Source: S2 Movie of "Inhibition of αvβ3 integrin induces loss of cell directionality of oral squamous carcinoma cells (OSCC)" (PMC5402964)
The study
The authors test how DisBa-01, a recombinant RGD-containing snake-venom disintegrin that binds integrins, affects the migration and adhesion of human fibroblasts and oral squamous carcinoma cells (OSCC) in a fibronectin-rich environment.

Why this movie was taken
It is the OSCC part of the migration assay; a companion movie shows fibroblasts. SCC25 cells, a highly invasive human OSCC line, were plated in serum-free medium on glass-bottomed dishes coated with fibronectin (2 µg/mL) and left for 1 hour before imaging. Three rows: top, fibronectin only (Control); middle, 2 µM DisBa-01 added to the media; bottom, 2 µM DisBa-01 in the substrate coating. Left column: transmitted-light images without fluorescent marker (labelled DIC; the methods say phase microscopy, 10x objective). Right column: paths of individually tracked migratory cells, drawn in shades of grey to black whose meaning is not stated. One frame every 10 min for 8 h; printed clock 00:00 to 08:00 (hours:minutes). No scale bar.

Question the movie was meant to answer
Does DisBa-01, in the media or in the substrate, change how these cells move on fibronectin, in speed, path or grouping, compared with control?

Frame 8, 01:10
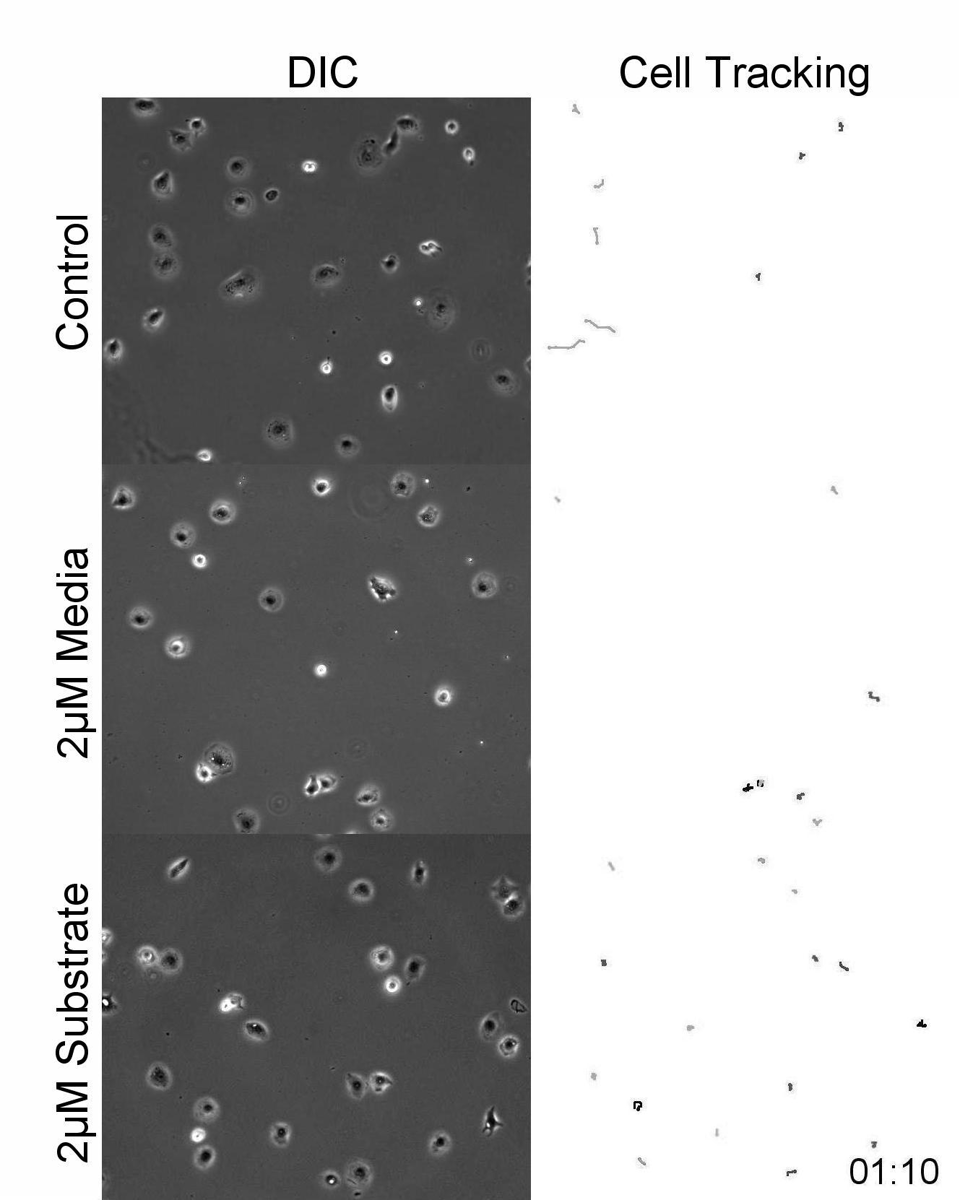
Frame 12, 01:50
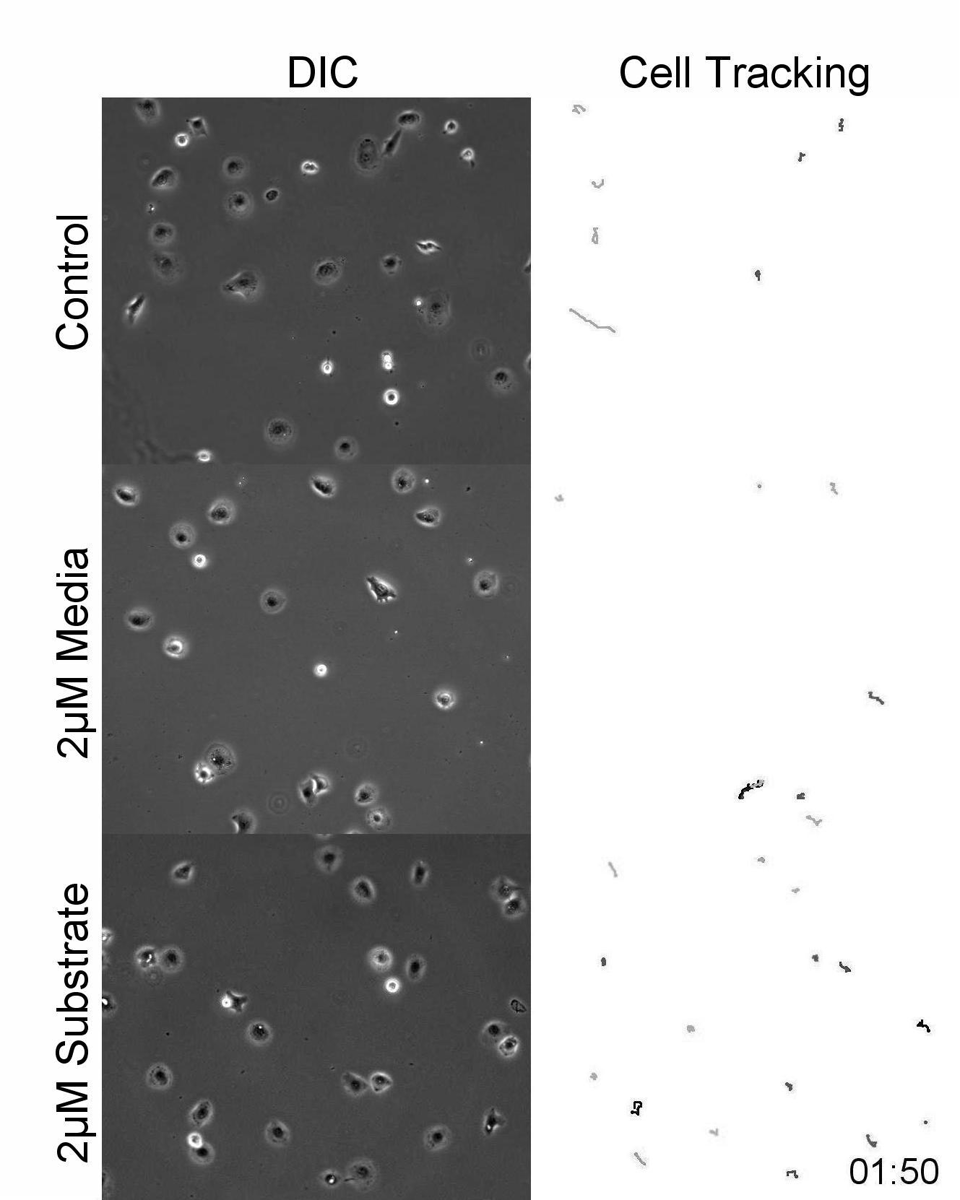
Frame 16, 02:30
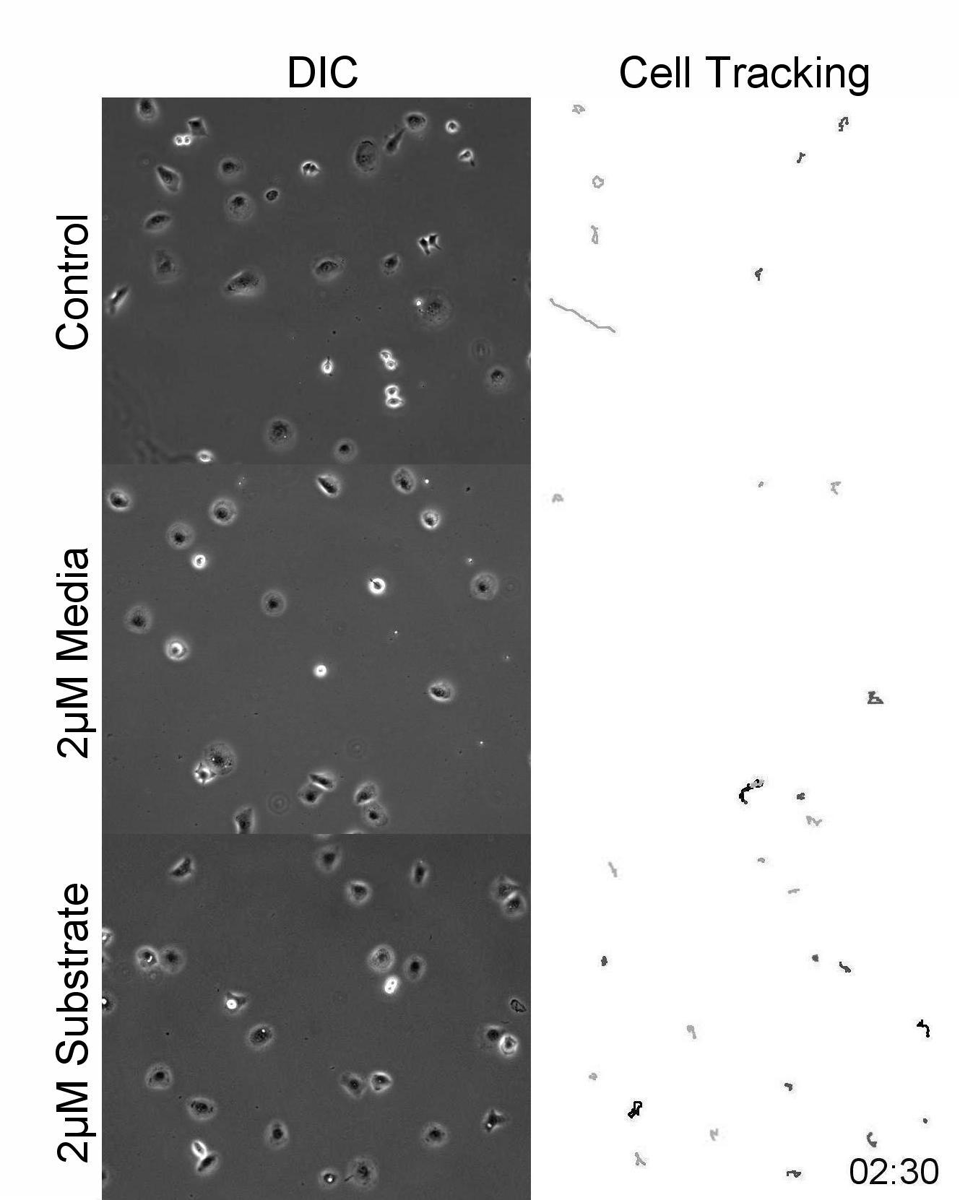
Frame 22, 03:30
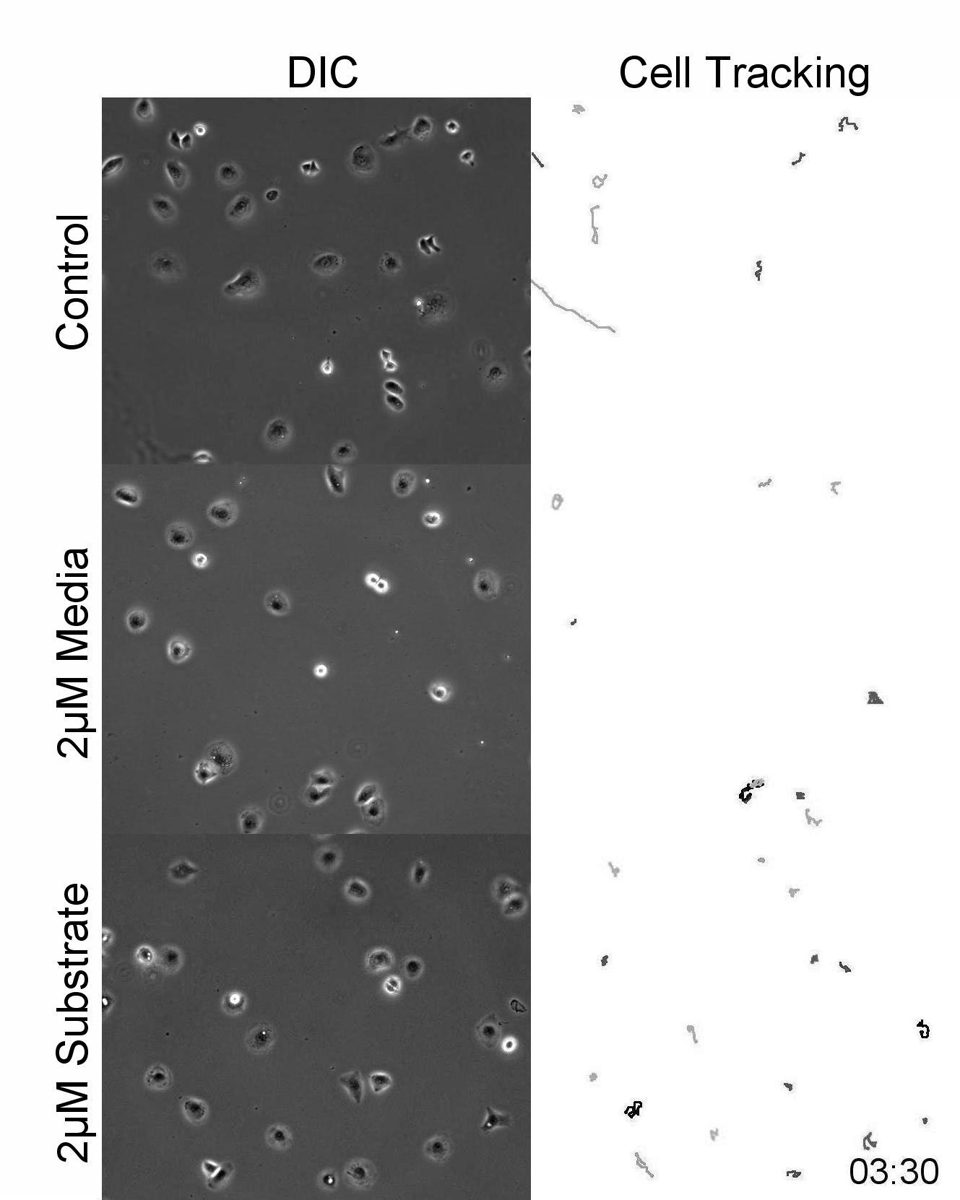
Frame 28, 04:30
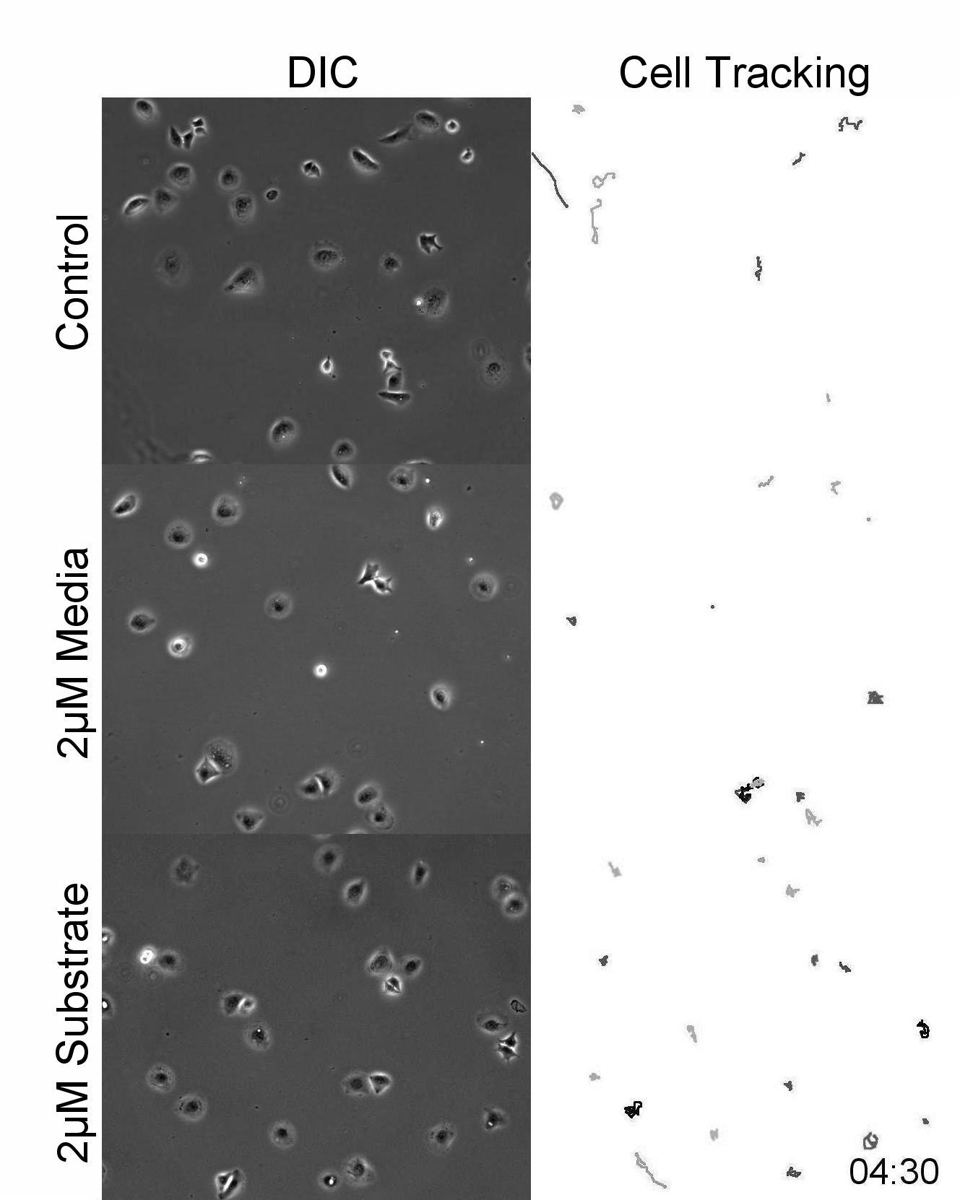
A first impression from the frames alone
Control long-distance migrants travel broadside, with the long axis roughly across the path (keratocyte-like). Seen: the early crawler is drawn out along one diagonal while its track runs along roughly the opposite diagonal. The entering migrant is bean- or crescent-shaped, with its long axis across its downward path at about 03:50-05:10. The outward-moving sister is also elongated across its track at 06:30-07:10, and its sibling is an arch moving off its broad side. My notes called these cells spindles, which implies tip-first crawling, and the frames fit that poorly. Established: fish keratocytes and some epithelial cells move with a wide fan-shaped front and the cell body stretched across the path. Inference: the few persistent SCC25 runs may occur when a cell switches into a wide-front mode, so treatment could change how often cells enter this mode and leave the speed of a typical cell unchanged. An elongated cell near the top of the DisBa-01-medium row also seems to drift slowly sideways to its long axis, by less than a cell width over hours, so the mode may form there without fast travel.

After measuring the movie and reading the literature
Fast-moving oral cancer cells travel sideways-on
In one untreated field, the five oral cancer cells found to travel in straight runs moved with the dark cell body stretched across the path, much as fish skin cells do, whereas fibroblasts in the companion movie travelled tip-first.

Two tests that the wider claim needs could not be made: there is no actin or myosin imaging of a runner, and straight runs are too few (6, 2 and 1 segments in Control, medium and substrate) to say whether DisBa-01 changes how often cells enter this mode.

What is seen is narrower and firm. Most SCC25 cells barely move; in Control a few run. In 5 of 5 distinct runners the dark cell body lies, by median, more across the path than along it; in 4 of 5 the median exceeds 60 degrees. For the four cells that the first reader named, including the shorter-moving arched sibling, this holds in 39 of 42 frames by dark body and 35 of 42 by outline. The entering migrant is the cleanest, 12 of 12 frames by both. Close views show a transverse crescent with a thin convex front, clearest in the sisters and migrant. Drift is negligible.

The population test agrees only in part. Large Control steps are broadside by dark body (median 69 degrees, interval excluding random); the outline points the same way, but its interval includes random, and medium-sized steps show no clear preference. Without excluding touching cells the outline result reverses. The same code reads fibroblasts as tip-first, 22 of 23 run segments, so it can report the opposite.

Outside this field the support is thin. In beta3-overexpressing cells, one of two runs is a fan with body across the path, but its outline axis reads 17 degrees; the other is oblique, and the few measurable steps in that movie's control row are tip-first. Crescents also appear in both treated rows of the main movie. One medium cell turns repeatedly, ending 4 pixels from its start after 151 pixels of path. That could mean fronts form but lose direction; it is one cell.

Keratocyte-like crawling is the best explanation of the Control runners, inferred from shape. Division may contribute to the sister pair. Chance is not excluded: five of five above 45 degrees has probability 0.03, and the cells were selected.

Fig 1 plots speed and tracks, Figs 2 and 5 fixed cells; none relates shape to path, nor did the passages read. The nearest paper opened, PMC4796868, links polarised protrusions to short-term persistence in fibroblasts. Fan-shaped crawling and its dependence on adhesion are established in fish keratocytes (abstracts). What is new is a description in one carcinoma line, a new case of a known kind.

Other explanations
1) Halo or segmentation artefact, about 0.07. For: outlines are only weakly elongated (about 1.05-1.7), the outline interval includes zero, and in the S4 fan outline and body disagree (17 against 85 deg). Against: in the named Control cells body and outline mostly agree, the crescent shape is visible, and fibroblasts read tip-first by both axes. 2) Chance or selection, about 0.08. Five of five cells above 45 deg has probability 0.03 under uniform angles (my calculation), and the cells were chosen for moving, with four already named for the pattern. 3) Respreading after division or repulsion between sisters: may explain the sister pair (about 0.4), which were still linked at frame 40, but not the migrant or crawlers. 4) Drift or flow: rejected. 5) DisBa-01 blocks front formation: poorly supported, crescents are seen in treated rows. 6) DisBa-01 leaves fronts but makes direction unstable: 1 clear pivoting cell, about 0.2.

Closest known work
Nearest paper opened: PMC4796868 (keyword passages). Same: on fibronectin, polarised protrusions stabilise lamellipodia and predict short-term persistent motion; blocking alpha5beta1 lowers persistence. Different: fibroblasts, and no body axis measured against path. What is left as new is only a description: SCC25 runners in one field carry the body across the path. Source PMC5402964 (opened by passages and figures): same cells and loss of directionality, no shape-to-path analysis. Abstracts only: PMC5039689 (fan-shaped fish keratocyte persistence needs alpha5beta1), PMC3086868 (adhesion strength sets keratocyte shape), PMC9563996 and PMC6799977 (switching between amoeboid and keratocyte-like modes). Danen et al. 2005, PMC2171933, not opened; from memory, alphavbeta3 against alpha5beta1 sets persistent broad-lamellipodium against random motility in epithelial cells. If so, it leaves little mechanistic novelty.

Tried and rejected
Uncleaned outline tracking read tip-first in all rows because touching neighbours merge; cleaned by solidity and area limits, though one merged Control pair remained (7-16 deg). Frequency by treatment: too few runs (6, 2, 1 segments). S4 statistics: too few isolated cells, mixed results. Readings against broadside that remain: one medium cell at 17-21 deg (7 steps), S4-medium cell at 16-33 deg (3 steps), S4-control steps at 25 deg, S4 fan outline at 17 deg, medium outline steps of 5-9 px at 24 deg. Authors' drawn tracks: longest extents 153, 61, 47 px Control, 34 medium, 55 substrate, but crossing paths can join. First reader's medium-row sideways cell: a crescent at the top edge, frames 19-33, cut by the panel border, so not measured. A chance figure of 0.004 in my first draft assumed all five cells above 60 deg; one is at 59, so I replaced it by 0.03. No absolute speed: no scale bar. Searches for oral carcinoma or human keratinocytes found no match, in titles and abstracts only.

